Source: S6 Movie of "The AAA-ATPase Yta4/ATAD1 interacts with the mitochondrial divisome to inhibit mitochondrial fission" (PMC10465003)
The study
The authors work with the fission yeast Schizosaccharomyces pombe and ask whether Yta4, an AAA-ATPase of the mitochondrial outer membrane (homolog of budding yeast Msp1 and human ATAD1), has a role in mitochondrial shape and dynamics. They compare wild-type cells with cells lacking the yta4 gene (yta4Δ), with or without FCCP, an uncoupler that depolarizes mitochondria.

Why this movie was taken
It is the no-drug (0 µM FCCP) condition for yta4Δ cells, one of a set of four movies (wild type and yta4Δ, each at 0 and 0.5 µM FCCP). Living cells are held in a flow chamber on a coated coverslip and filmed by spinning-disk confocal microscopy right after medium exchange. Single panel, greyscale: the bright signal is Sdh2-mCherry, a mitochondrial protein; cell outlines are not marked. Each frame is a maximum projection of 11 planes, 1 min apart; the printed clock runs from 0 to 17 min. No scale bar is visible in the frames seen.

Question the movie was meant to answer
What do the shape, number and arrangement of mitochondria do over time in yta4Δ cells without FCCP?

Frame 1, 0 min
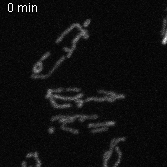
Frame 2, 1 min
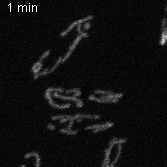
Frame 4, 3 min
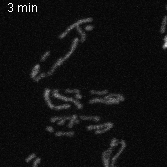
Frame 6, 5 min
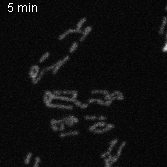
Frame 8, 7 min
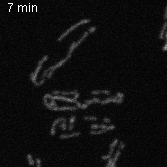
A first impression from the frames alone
Mid-cell is a recurrent break in the mitochondrial array, usually on one flank only. In all three well-seen cells, tubule ends stop near mid-cell. On one flank of the uppermost cell, the gap between the short rod and the smooth tubule is never clearly bridged in 17 min. In the second cell, the upper-flank gap stays mostly open while a bridge crosses lower down. The third cell has no crossing tubule from 5 min on. The uppermost cell's long strand also breaks around mid-cell at 5 and 8 min. Interphase microtubule bundles in fission yeast overlap near the nucleus at mid-cell, with plus ends facing the tips. Mitochondria carried by opposite halves of a bundle could therefore meet, part or be kept separate there (inference). The notes treat these gaps cell by cell and mainly consider a septum, which would not explain a gap on one flank beside an intact bridge on the other.

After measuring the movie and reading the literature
Yeast mitochondrial networks thin out at mid-cell
In 14 of 15 fission yeast cells measured, with or without Yta4, the mitochondrial network was thinnest at the middle of the cell; in 7 of the 9 cells where the two sides were compared, the gap lay mostly along one side, and why is not known.

Fission yeast mitochondria are long tubules running along the cell. The first reader saw that in yta4Δ cells they repeatedly stop at mid-cell, often along one flank, and suggested that microtubule bundles overlapping near the nucleus set the break. The tests that would settle the cause need nuclear and microtubule markers, and no movie has them. The cause is untested.

What the reader saw is there. In the uppermost cell the space between the short rod and the smooth tubule stays at background in 18 of 18 frames, while the opposite strand breaks only at 5 and 8 min. In the second cell the upper flank is open in 18 of 18 frames while a strand crosses from 6 min on. In the third cell nothing crosses from 5 min on, but the gap takes in both flanks. The same spanning test at the quarter positions finds a strand in 105 of 108 checks.

It is wider than this movie. Mitochondrial area is lowest near mid-cell in 14 of 15 cells, and in 11 of the 12 that did not suggest the idea. This includes wild type, 3 of 4 cells, so it does not need loss of Yta4. Six of the twelve are FCCP-treated yta4Δ cells, where fragmentation may interfere. One wild-type cell, S1, is the exception. The gap is mostly one-sided in 7 of 9 cells.

Several measurements narrow the claim. A strand spans mid-cell in every frame in 3 of 9 cells. Strand number is not reduced in 2 of 9. Free ends exceed chance at mid-cell in only 4 to 6 of 9 cells, depending on threshold, and only 5 of 16 gap edges are steady. This is a low-coverage zone, not a fixed boundary, and the weak clustering of ends counts against the strict overlap idea.

For the cause, I put about 40% on the nucleus together with half-bundle organisation and about 30% on nuclear crowding alone. Published work gives the ingredients: antiparallel bundles centring the nucleus, and mitochondria bound to microtubules. A septum is not visible in the time-0 DIC of these cells.

Figs 1, 2 and 3 of the source paper count mitochondria and fission events and show such gaps in stills without comment. The nearest paper I opened, PMC10112971, gives no such map in the passages read; a key earlier paper was not accessible. What remains new is a count from 15 cells of a modest, ordinary-looking feature whose cause is open.

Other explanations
1. Nuclear crowding alone, with an off-centre nucleus closing one flank: about 30%. For: mid-cell position; needs no clustering of ends; by-eye scaling from the Fig 2 bar gives a gap near 2 µm (approximate). Against: 7/9 cells have a mostly one-sided gap, and tubules cross at the same position. Nucleus position untested.
2. Random fission gaps or small-number coincidence: about 15%. For: 15 cells, hand-placed axes, flank chosen after viewing, weak end clustering. Against: 11/12 held-out cells.
3. Septum or division as general cause: about 5%. No septum visible in time-0 DIC of the three S6 cells or the three measured S4 cells; not checked in S1-S3. Early mitosis not excluded.
4. Signal lost in projection: about 5%. 11 planes at 0.5 µm; medial-only loss unlikely, but the raw stacks are not available.
5. A yta4Δ effect on position: about 5%. Against: wild-type S4, 3/3 cells. An effect on the number of crossing strands was not testable with these numbers.

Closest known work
Nearest opened: PMC10112971 (passages read). Same: fission yeast, microtubule-bound mitochondria, nucleus centred by antiparallel bundles, mitochondria shared in proportion to daughter area. Differs: no map of mitochondrial coverage along the cell or one-flank gap in the passages read.
PMC4457142 (passages read): mitochondria distributed by dynamic microtubules; a tubule tip can move from cell centre to the tip. Differs: no mid-cell gap statistics in the passages read.
PMC6416417 (Mehta et al. 2019; tried, not in the open collection): known only as cited in PMC10112971; may contain similar images.
PMC2996303 (opening only; not opened): bundle tomography.
Left as new: only the count that mitochondrial area is lowest at mid-cell in 14/15 cells and mostly one-sided in 7/9.

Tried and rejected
Yta4 dependence of the position: wild-type S4 shows it in 3/3 cells. Septum as general cause: none in time-0 DIC of the S6 cells. Threshold effect: area minimum stable at three thresholds. Clustering of free ends at mid-cell: 4-6 of 9 cells, not claimed. Steady gap edges as a general feature: 5 of 16, claim dropped. Complete break as a general feature: 3 of 9 cells are spanned in every frame, so the claim is narrowed to low coverage. The two-flank split is crude when a central strand hides an outer gap (S1).

